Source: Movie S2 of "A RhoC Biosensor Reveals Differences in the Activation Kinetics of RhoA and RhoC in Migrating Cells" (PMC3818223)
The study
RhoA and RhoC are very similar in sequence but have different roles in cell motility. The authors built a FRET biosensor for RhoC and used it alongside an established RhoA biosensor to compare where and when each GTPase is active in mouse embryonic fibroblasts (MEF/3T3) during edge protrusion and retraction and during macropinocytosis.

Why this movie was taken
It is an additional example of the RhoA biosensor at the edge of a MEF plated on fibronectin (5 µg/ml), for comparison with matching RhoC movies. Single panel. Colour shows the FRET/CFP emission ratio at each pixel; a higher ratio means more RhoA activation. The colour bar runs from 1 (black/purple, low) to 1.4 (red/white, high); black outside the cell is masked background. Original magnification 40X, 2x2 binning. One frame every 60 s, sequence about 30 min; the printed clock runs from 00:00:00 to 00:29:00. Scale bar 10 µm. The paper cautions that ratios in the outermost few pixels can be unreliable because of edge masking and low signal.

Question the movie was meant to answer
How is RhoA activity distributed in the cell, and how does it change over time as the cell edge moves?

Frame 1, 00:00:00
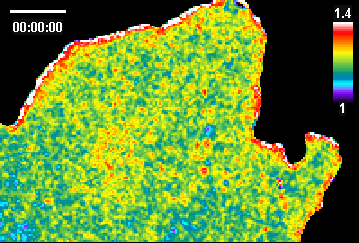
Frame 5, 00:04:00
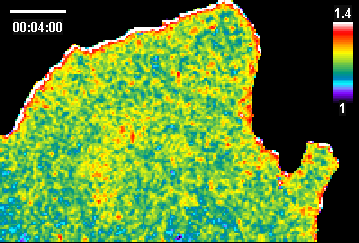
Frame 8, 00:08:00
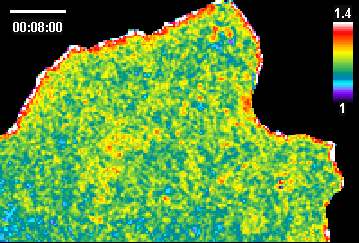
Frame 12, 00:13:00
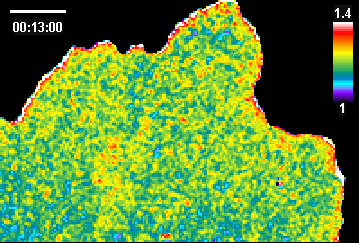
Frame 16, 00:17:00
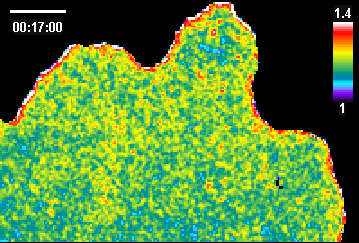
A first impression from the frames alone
The fastest protrusion has one of the weakest RhoA rims, and the rim strengthens after the edge slows. Seen: between frames 6 and 7 (two minutes; 00:06:00 is missing) the cell fills the notch. The crown of the new bulge in frame 7 has a thin, patchy rim that is near interior level in places, while the lobe tip beside it has a strong rim. The new margin is still thin in frames 8-9. By frame 10, when it has nearly stopped, a stronger rim covers much of it. Known: Rac-driven protrusion can antagonise RhoA, and RhoA was reported low in PDGF-driven protrusions. Inference: this cell may use two protrusion modes, a slow one with a RhoA rim (lateral margin) and a fast infill with little RhoA that is re-armed afterwards. Membrane fusion or zippering of the notch walls would also explain the speed. A thin new sheet with low signal is the main technical alternative.

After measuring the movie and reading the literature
Fast gap filling shows no clear RhoA loss
When this fibroblast quickly fills a gap in its edge the RhoA signal at the new edge is patchy, but only 6 of 28 fast advances in two cells had clearly weak signal and only 4 of 11 gained signal after slowing, so a separate low-RhoA way of protruding is not supported.

The cause of the patchy rim cannot be tested here: there are no raw channels, no control sensor, no Rac1 and no fast sampling. What can be tested is the pattern, and it largely fails.

The event is real. Between frames 6 and 7 the notch between cell body and side lobe fills, its margin advancing about 4.8 µm in two minutes before almost stopping. The new crown looks thin and patchy.

I converted colour to ratio and measured the rim by depth, relative to nearby interior. In frame 7 the crown excess at 0.36-0.9 µm is 0.101, against 0.085 +/- 0.019 for the same margin from frame 10 on. Its hot-pixel fraction is lowish but within that later range. The weakest crown is frame 9, after the stop. Frames 10-11 are stronger, but frames 12-13 fall again. That is fluctuation and not re-arming.

Some results lean the other way. The notch flanks in frame 6 are weak for their direction, at the 5th to 9th percentile. In this movie, 8 of 12 fast advances are below the median, and edge that stays fast for two intervals is weak. Yet the lobe-side wall was already weak in frames 1-4, when retreating or still. Over the whole movie, rim and speed are essentially unrelated once edge direction is accounted for.

Movie S1, the only other testable RhoA cell, has 7 of 16 fast advances below the median. Together, 15 of 28 are below the median and 6 of 28 in the bottom quartile, about what chance gives; of 11 measured after slowing, 4 gained rim. These events are not fully independent. S1 also has a notch infill. Its apex is rimless in frames 1-2, so the measurement can detect a missing rim. While still fast it is normal at 0.36-0.9 µm (62nd-84th percentile) but low in hot fraction (10th, then 36th), reaching the 64th after stopping. This is mixed evidence. In frame 1 the deficit is confined to the outer 0.9 µm, as a mask or background error would give (inference).

The paper warns about the outer three pixels, acquires both channels simultaneously, and reports RhoA following edge motion by about 30 seconds. Figure 2A shows this cell before the infill. RhoA loss in PDGF-driven protrusion with return on stalling is already published.

Verdict: rapid infill confirmed; the rim-speed relation and two-mode reading not supported. What remains is a hint, from two notches in two cells, that a notch about to fill has a weak outer rim.

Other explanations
1. Ordinary RhoA lag behind protrusion as the paper reports (29 s mean), about 12%. For: brief deficit on new margin; frames 10-11 rise; S1's notch strengthens over frames 2-5. Against: weak frames 8-9 and 12-13 after the stop.

2. Low RhoA at concave notches before and during filling (Rac/Rho antagonism or other), about 8%. For: 2 of 2 infilled notches show low hot fraction early. Against: two events only; in S1 frame 1 the deficit is in the outer 0.9 µm while 0.9-1.9 µm is 0.12, equal to the left margin, as a mask or background error would give. The top notch of the main movie starts with a good rim (0.54-0.60, frames 12-14) and weakens to 0.17 by frame 28, so concavity alone does not set the rim.

3. A distinct fast low-RhoA protrusion mode, re-armed afterwards, about 5%. For: S1's notch hot-fraction percentile goes 0.10, 0.36, 0.36 while fast, then 0.64 after stopping. Against: at 0.36-0.9 µm the same margin is at 0.62-0.84 while fast; 22 of 28 fast advances are not in the bottom quartile; 7 of 11 did not rise on slowing.

4. Wall fusion/zippering as cause of speed: untestable with a 2 min gap.

5. Exposure lag between channels: excluded as main cause by simultaneous two-camera acquisition.

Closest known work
Nearest opened: PMC4766498 (passages read). PDGF-induced fibroblast protrusion lowers RhoA cell-wide, and RhoA re-appears at the edge on stalling: the same story as proposed, but stimulus-driven; it also cites high RhoA in fibronectin-induced protrusion. Nothing established is left as new; only the two-event hint about notches is not in it.
PMC3818223 (source, read): RhoA lags protrusion by ~30 s; same cells and sensor; no notch event.
PMC10724141 (passages read): Rac in protrusion, Rho later and in retraction; A431 cells.
PMC11378911 (passages read): Rho enriched in retractions, not protrusions; endothelial cells.
PMC8942371 (passages read): high RhoA-GTP precedes retractions; HT1080.
PMC12527913 (search opening only): concave versus convex epithelial edges; no RhoA fibroblast notch.
PMC2885353 (recalled id): not available, not used.

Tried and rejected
Frame-wide fluctuation as cause of the frame 9-to-10 rise: crown did not track other north-facing margins (rho 0.10, p=0.63). Bleaching: interior median steady at 1.16-1.195. S1's raw positive rim-velocity correlation (0.2-0.3) mostly disappears after orientation correction; at 0.36-0.9 µm it is -0.10 (interval -0.19 to 0.01) and for hot fraction +0.09 (0.03 to 0.17), so it is not used as evidence. The earlier statement that S1's infill rim is fully strong by frame 3 is withdrawn: it is strong in ratio at 0.36-0.9 µm (62nd percentile) but low in hot fraction (10th). A check's segment filter missed the upper margin and a check crashed; replaced by checks. Positive control: the metric finds the visibly rimless S1 notch (hot fraction 0.19-0.23 against 0.65-0.83 in neighbours). Signed-distance velocity understates motion across a closing notch; crown advance was read from the mask. Events in a check share cells and some are consecutive frames of one advance, so they are not independent.

